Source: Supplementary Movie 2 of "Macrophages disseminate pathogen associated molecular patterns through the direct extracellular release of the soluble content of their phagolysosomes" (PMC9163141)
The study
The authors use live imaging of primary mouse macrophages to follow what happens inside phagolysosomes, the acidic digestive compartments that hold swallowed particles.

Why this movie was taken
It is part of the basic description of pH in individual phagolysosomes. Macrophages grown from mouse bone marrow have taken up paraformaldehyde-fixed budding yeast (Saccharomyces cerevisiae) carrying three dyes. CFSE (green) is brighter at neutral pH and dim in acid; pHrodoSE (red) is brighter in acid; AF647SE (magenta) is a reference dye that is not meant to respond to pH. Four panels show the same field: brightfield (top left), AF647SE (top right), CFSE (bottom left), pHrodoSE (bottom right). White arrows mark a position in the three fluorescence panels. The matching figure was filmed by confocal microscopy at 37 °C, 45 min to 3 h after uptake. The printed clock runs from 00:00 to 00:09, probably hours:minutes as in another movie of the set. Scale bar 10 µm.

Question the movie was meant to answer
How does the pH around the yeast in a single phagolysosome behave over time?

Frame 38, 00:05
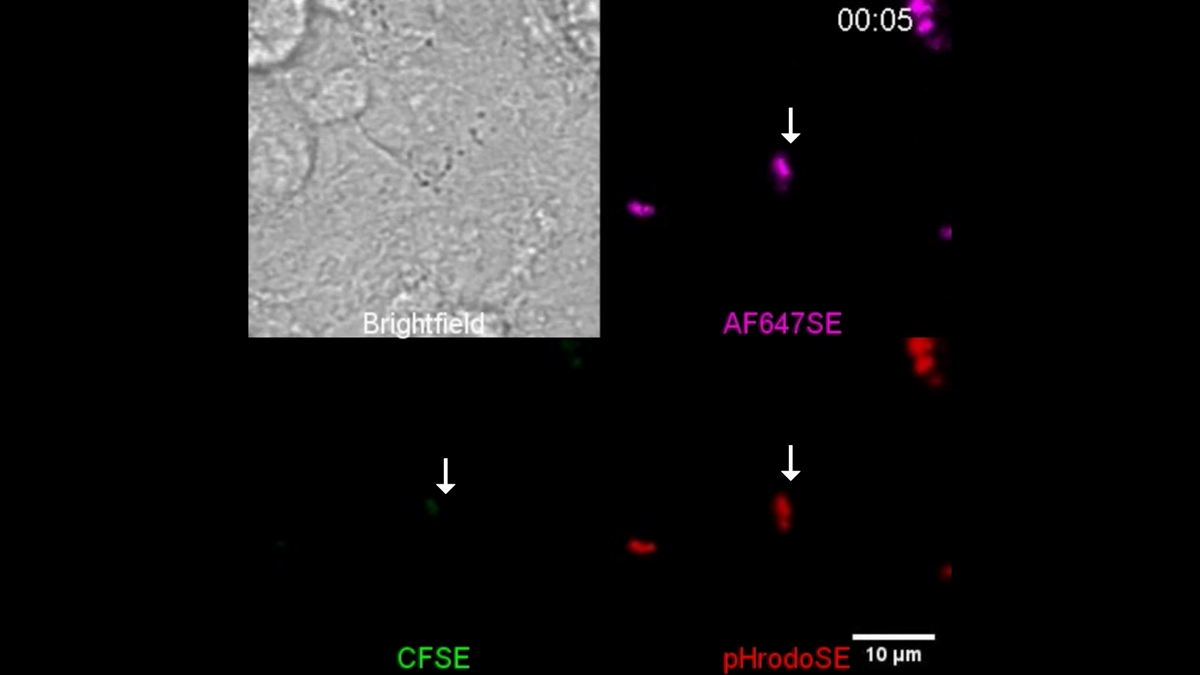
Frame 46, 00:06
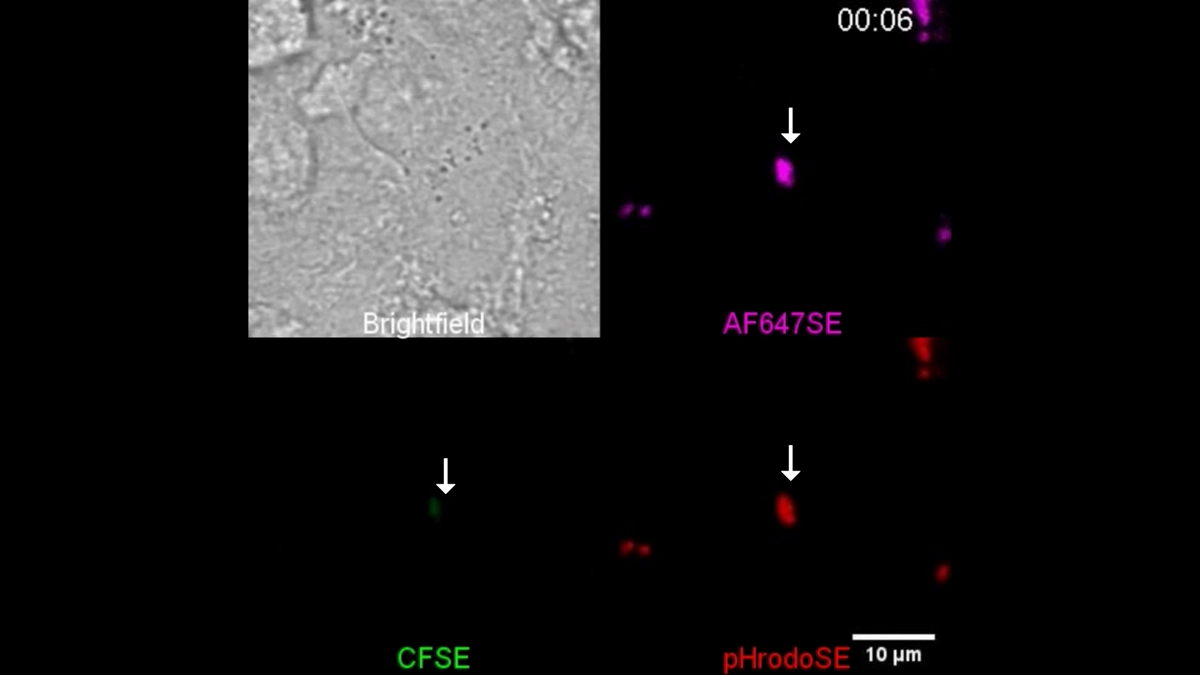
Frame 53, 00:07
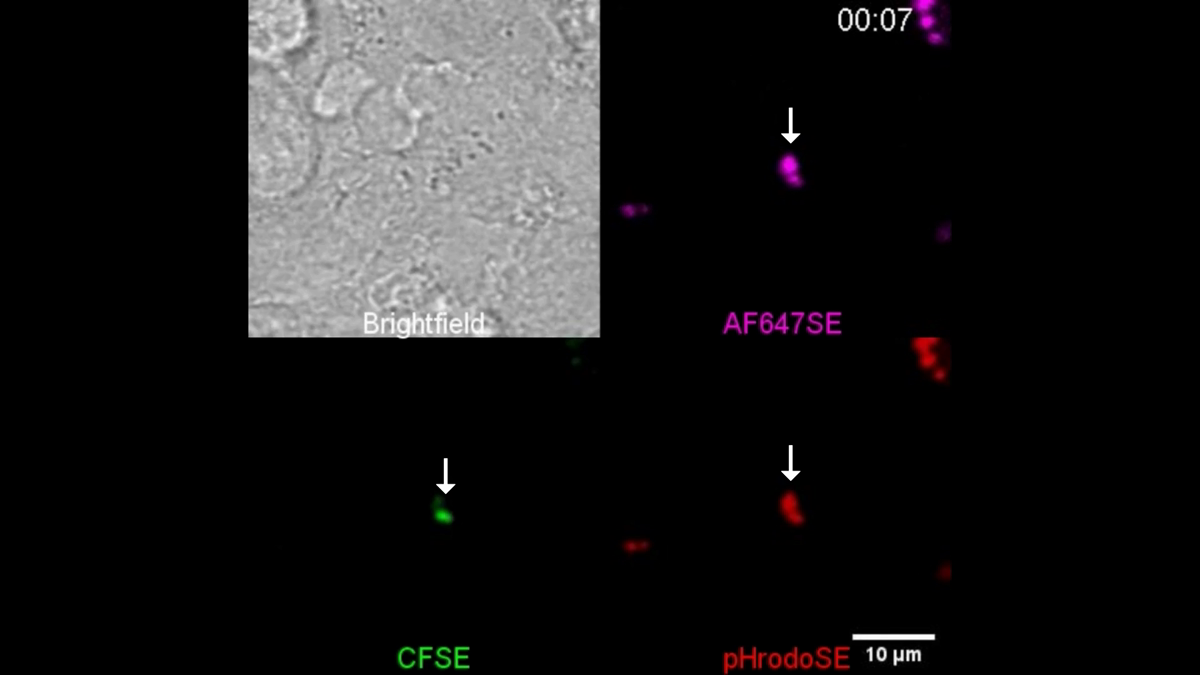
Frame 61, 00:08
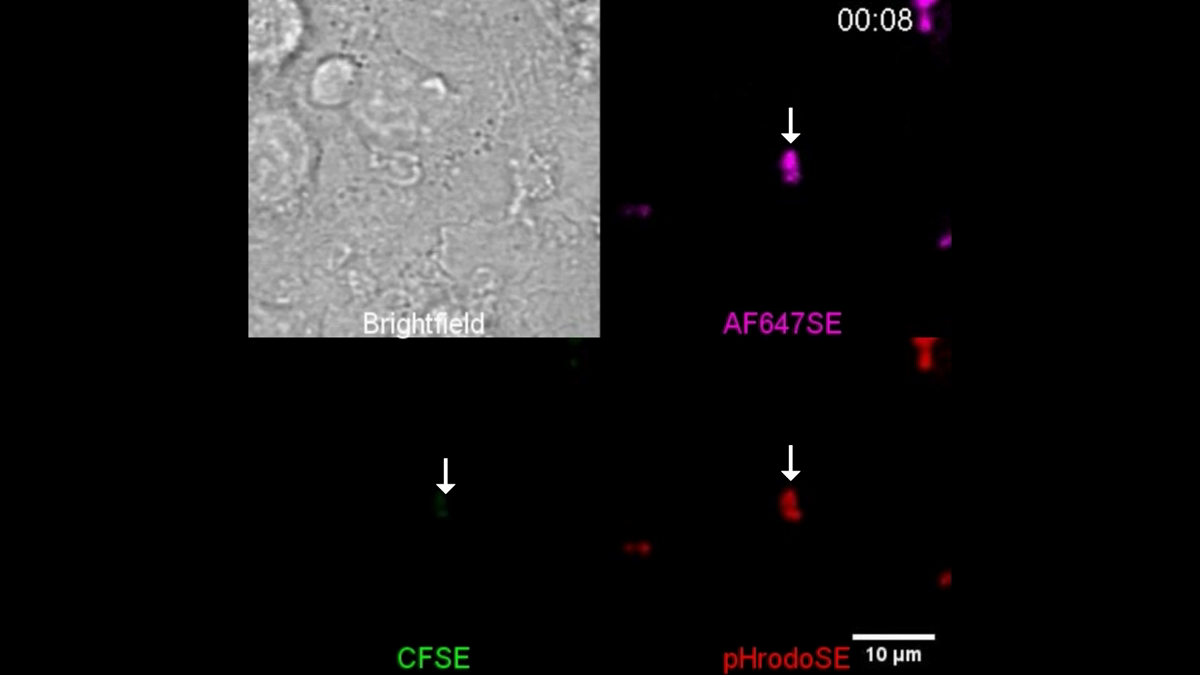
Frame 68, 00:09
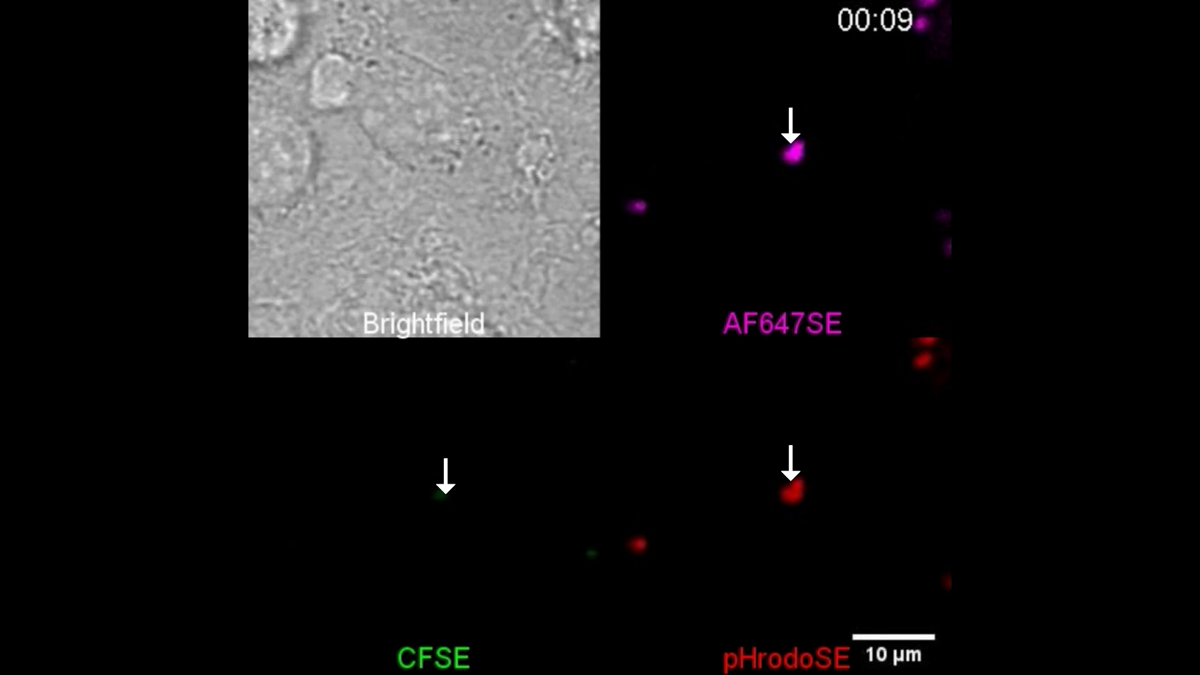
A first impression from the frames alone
One-reading CFSE flash in an otherwise acidic phagolysosome, gone by the next reading. Seen: CFSE is faint at 00:06, peaks about sevenfold higher in one lobe at 00:07, and has fallen by about nine-tenths at 00:08. AF647SE in that lobe does not rise, so more yeast in focus does not explain it. Established: CFSE brightens as pH rises, and V-ATPase can re-acidify a lumen after a leak closes. Inference: this phagolysosome briefly lost protons and recovered within about a minute. Fixed yeast cannot grow or neutralise the lumen, so the trigger would have to come from the macrophage: a leak, fission or tubulation with leakage, fusion with a less acidic vesicle, or opening to the cytosol or outside. The companion bacterial movie shows a similar flash, so it may be a recurring behaviour. It is a single reading, and a CFSE-rich fragment or movement between channel captures remains possible.

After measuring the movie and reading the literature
Known brief acid-loss flash in a digestive compartment
One swallowed particle inside a macrophage lights up for a single one-minute reading in the dye that brightens when acid is lost, then dims again; this is the very event the movie was published to show, although here the second, acid-loving dye does not clearly dim as the caption says.

Macrophages digest swallowed particles in acidic phagolysosomes. Here a fixed, dye-labelled yeast reports acidity: CFSE brightens when acid is lost, pHrodo should dim, AF647SE should stay level.

What is seen. The movie holds ten distinct images about a minute apart. One of 45 spot-readings flashes, with CFSE/AF647SE 1.15 against at most 0.20 in the rest. In the lower lobe of the arrowed object CFSE goes 8, 118, 11 at 00:06, 00:07 and 00:08, while AF647SE goes 128, 114, 113. The upper lobe and other objects do not flash, so there was no gain step. The CFSE peak lies on the AF647SE and pHrodo peaks of the same lobe. The S. aureus movie has one matching flash, on two touching cocci.

What speaks against a simple reading. The legend says pHrodo is lost at the same time. Here pHrodo/AF647SE is 0.97, 1.01, 1.00, or at most 8% low by lobe peaks. In the S. aureus movie the normalized ratio is not clearly low either. The measure can see a fall: on beads it drops 24-33% in four of four, and in two of these it recovers fully; at equal DQ Green, bead 1 reads 0.69 then 0.95, so bleed-through does not explain that bead. A partial pH rise, a flash shorter than the gap between channels, or red blur from the neighbouring acidic lobe could explain the mismatch (inference). A clamped-pH or simultaneous-channel test cannot be run on these movies.

Explanation. A brief loss and recovery of acidity is still most likely, about 75%. It is what the movie was published to show: the legend, the Results, Fig. 1a,b and Supplementary Fig. 1 all report it. Fig. 2a ties a CFSE flash on a bead to loss of lumenal tracer, and Fig. 3 shows outside substrate entering while cytosolic GFP stays flat. The authors call this eructophagy. The cause of this single yeast event is untested, as the movie carries no content marker. Repeated 'pH flashes' around live, growing Candida were reported earlier and attributed to tears and repair.

The finding is a correct rediscovery of the paper's opening observation. What remains is a narrow caveat: this example shows the CFSE half of the claim but not the pHrodo half, so 'complete' neutralization is not demonstrated by it.

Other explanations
1. Transient tear with repair, venting to cytosol: about 20%. For: the authors say instability likely explains some such events; growing Candida causes repeated pH flashes. Against: this cargo is fixed, and cytosolic GFP did not enter in the authors' bead assay. Untested in this movie.
2. Between-channel movement, a CFSE-rich fragment, or focus: about 20-25%. For: single reading; pHrodo essentially unchanged; also no clear ratio fall in Movie 1. Against: AF647SE and pHrodo peaks lie within about 1 px of the CFSE peak, AF647SE does not rise, a lobe of the same shape remains at 00:08 with dim CFSE.
3. Display gain, bleed-through or encoding fault: below 3%; 44 of 45 spot-readings stay low, including those in the same image.
4. Fusion with a less acidic vesicle, or tubulation leak: below 10%; no evidence either way.

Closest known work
PMC9163141 (opened; source): same movie, event and interpretation, plus a mechanism; differs only in stating that pHrodo falls and neutralization is complete. PMC6134096 (opened): 'pH flashes' in acidic phagosomes sampled every 5 s, up to 6 per phagosome, attributed to hyphal stretching with tears and repair; same transient proton loss, but live growing Candida in RAW 264.7 cells rather than fixed cargo in primary macrophages. PMC7713255 (not opened; abstract opening only): phagosome integrity in fungal infection. The paper's reference 12, cited for earlier transient neutralization, was not found by a title search from memory. Left as new: only the mismatch between CFSE and pHrodo in this one published example.

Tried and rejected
A check used the wrong area for the CFSE lobe; only its list of distinct images is kept. Red-green correlation shifts 4 px at frame 53 because the flash dominates, so a common panel offset was used. 
Census on Movie 1: 11 of 151 spot-readings pass the ratio threshold, but 9 of these have weak AF647SE (20-44) and CFSE of only 25-43; they are small-denominator cases, so the ratio threshold alone is not specific there. 
Movie 1 pHrodo: the flashing cocci are dimmer in red (131, 148, against 162-198 for the top three spots one reading before) but their AF647SE-normalized ratio is not clearly low. 
Movie 3 as positive control: pHrodo/AF647SE falls about 24-33% on 4 of 4 beads, but DQ Green is saturated before loss and may bleed into red. Bead 1 argues against bleed-through: at equal DQ Green (108 and 109) its ratio is 0.69 and 0.95. Bead 3 likewise recovers to about 1.0. Beads 0 and 2 do not recover fully, so only 2 of 4 are clean evidence of a reversible pHrodo fall. Tracks 6-9 locked onto static labels and were ignored.

